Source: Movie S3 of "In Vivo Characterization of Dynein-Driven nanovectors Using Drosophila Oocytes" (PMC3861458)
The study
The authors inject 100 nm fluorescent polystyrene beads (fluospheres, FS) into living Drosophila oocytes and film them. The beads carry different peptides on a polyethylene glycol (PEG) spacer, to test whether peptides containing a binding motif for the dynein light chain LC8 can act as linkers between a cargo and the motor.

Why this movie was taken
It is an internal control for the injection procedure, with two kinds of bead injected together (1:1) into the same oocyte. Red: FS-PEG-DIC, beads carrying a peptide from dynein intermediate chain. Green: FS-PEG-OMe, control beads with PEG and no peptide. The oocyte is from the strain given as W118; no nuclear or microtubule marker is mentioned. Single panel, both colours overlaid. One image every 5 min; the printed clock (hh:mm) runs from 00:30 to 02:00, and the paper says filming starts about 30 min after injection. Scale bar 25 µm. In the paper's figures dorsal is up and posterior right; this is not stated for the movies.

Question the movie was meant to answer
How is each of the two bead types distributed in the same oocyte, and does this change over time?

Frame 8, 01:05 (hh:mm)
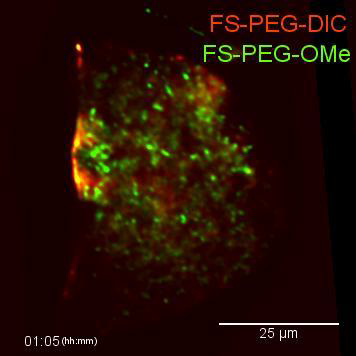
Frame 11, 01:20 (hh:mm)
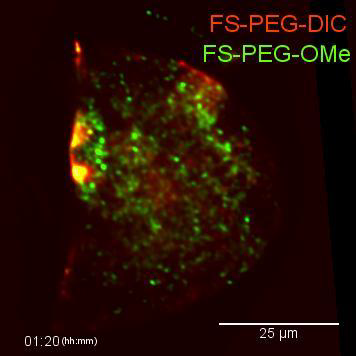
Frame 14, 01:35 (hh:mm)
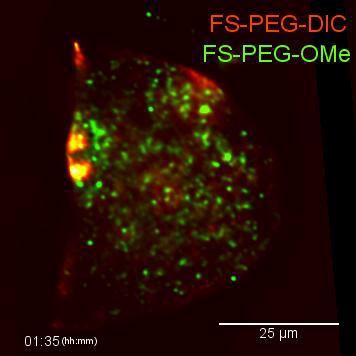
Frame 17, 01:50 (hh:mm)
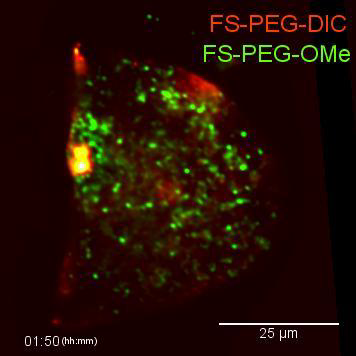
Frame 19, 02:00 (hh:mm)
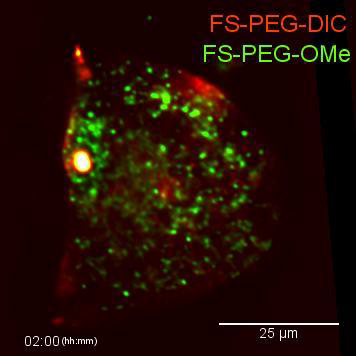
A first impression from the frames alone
Two separate DIC deposits draw together while still apart, far more slowly than a walking motor. Seen: the lower half of the band compacts by 01:15 and the upper half by about 01:35. The pair then shortens from about 10 to 6.5 µm in 15 min as both outer ends retreat and the gap closes. The upper deposit moves more. Established: dynein cargoes typically run at a sizeable fraction of a micron per second or more, whereas this closure is only a few tenths of a micron per minute. Inference: unhindered motor runs do not set the pace. Something slower must pull the deposits across the gap, such as a contracting cortical network, focusing of minus ends by bead-bound dynein, cortical flow, or shrinkage of material between them. Simple stickiness explains fusion after contact but less easily the approach before contact.

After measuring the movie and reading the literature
Bead band closes up into one cortical spot
In one fly egg cell, beads carrying a dynein-linking peptide line part of the front edge, thicken into two lumps joined by a thin line, and over about half an hour close up at roughly 0.2 micrometres per minute into one dense spot; what pulls them together was not tested.

What is untested comes first. Nothing in this movie labels minus ends, nucleus or myosin, there is one focal plane, and no inhibitor is added once the lumps exist. The force behind the event is therefore unknown, and it was counted once: 1 oocyte here and 0 of 5 other movies with full fusion.

The event itself is clear. Beads carrying the dynein intermediate chain peptide line part of the anterior edge, thicken into two lumps and close up into one spot. Centres approach from 7.35 to 3.8 µm between frames 12 and 16, about 0.18 µm/min, and the outer ends retreat at three thresholds. Two peaks persist to frame 17 and one remains at frame 18. The lumps are not truly separate: a thin cortical line joins them for much of the time, so this is better seen as a C-shaped deposit closing a dark wedge.

Each lump keeps its bright area from frame 11 to 16. A thin fixed ring sliding through the plane should have doubled in sectioned area, and it did not. A cup-shaped deposit or a moving nucleus stays possible: red-channel signal falls overall, bright area drops after frame 16, and in movie S2 the marked nucleus section shrinks while its deposit compacts.

The first reader is right that the pace is far below the paper's 0.4 µm/s for directed runs, but a mass of many beads need not travel at run speed. On the upper side, control beads nearby show little matching shift, and the test recovers a known added shift. Its power is low, and on the lower side it is inconclusive, with two steps towards the lumps. Local flow is made less likely, not excluded. I favour compaction of a cortical deposit at about 45%; dynein-driven focusing of minus ends is one inferred way to get it.

Support elsewhere is partial. S2, with the same bead, gathers beside the nucleus but keeps two peaks; S4 keeps its patches apart; S1 has control beads and no band. The paper shows the two-lump stage as a still in Figure 2e and says nothing of compaction; Figures 3 to 5 and S2 add no time course of it.

The nearest biology is bicoid RNA moving from an anterior ring to a central disc. What is left as new is a single time course in synthetic beads. A z-stack with Patronin and a nuclear label would decide.

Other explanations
1. Changing section through a cup or ring at the nucleus-cortex contact (about 25%). For: one plane; outline area grows 1458 to 1703 µm2 and contrast changes; early dark hole is lost; bright signal and area drop in f17-19; in S2 the marked nucleus section shrinks from about 52 to 40 px (f3 to f11) while the deposit compacts, so nuclear position or focus changes alongside. Against, for a thin fixed ring only: total section area should rise from 30.6 to about 61 µm2 by f16; seen 29.3. A cup, or a shifting nucleus, is not tested by this.
2. Cortical contraction or flow (about 15%). For: slow, both ends retreat, lower OMe shows -2 px in two steps. Against: upper OMe does not follow and faint red at y 119-125 stays. Deeper OMe cannot exclude a thin flow.
3. Stickiness or bead exchange (about 10%). For: densification at the end, falling red total. Against: each lump's area is steady while approaching.
4. Drift, clipping or frame faults as main cause (about 5%). Against: frames all differ, no white clipping before f17, drift cannot change separation.

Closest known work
PMC5125753 (opened, passages), the nearest in the oocyte: bicoid RNA moves from an anterior ring to a central disc by a new microtubule organising centre at stage 10b. Same: anterior cargo gathers to a focus. Differs: RNA, whole anterior; here a band of about 15 µm, off centre, stage unknown.
PMC4764591 (opened, passages): asters fuse and networks contract in frog extract, proposed to be dynein clustering minus ends. Differs: extract, no beads.
PMC4943857 (opening of abstract only): Patronin/Shot foci hold minus ends at the oocyte cortex. PMC2980492 (opening only): gurken RNA transport and trap.
PMC3861458 (source, opened): static perinuclear accumulation.
Left as new: only the time course of one synthetic-bead deposit closing into a spot.

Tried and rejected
Yellow as trapped OMe: rejected as evidence. Thin fixed ring moving through the plane: predicted area doubling not seen. Drift: cannot close the pair. Full fusion in S2: not found. OMe shift test: works on synthetic shifts but weak on the upper side and inconclusive on the lower. Finding the nucleus from a dark hole: clear only in f1. S8 kymograph: invalid, scale bar dominated.

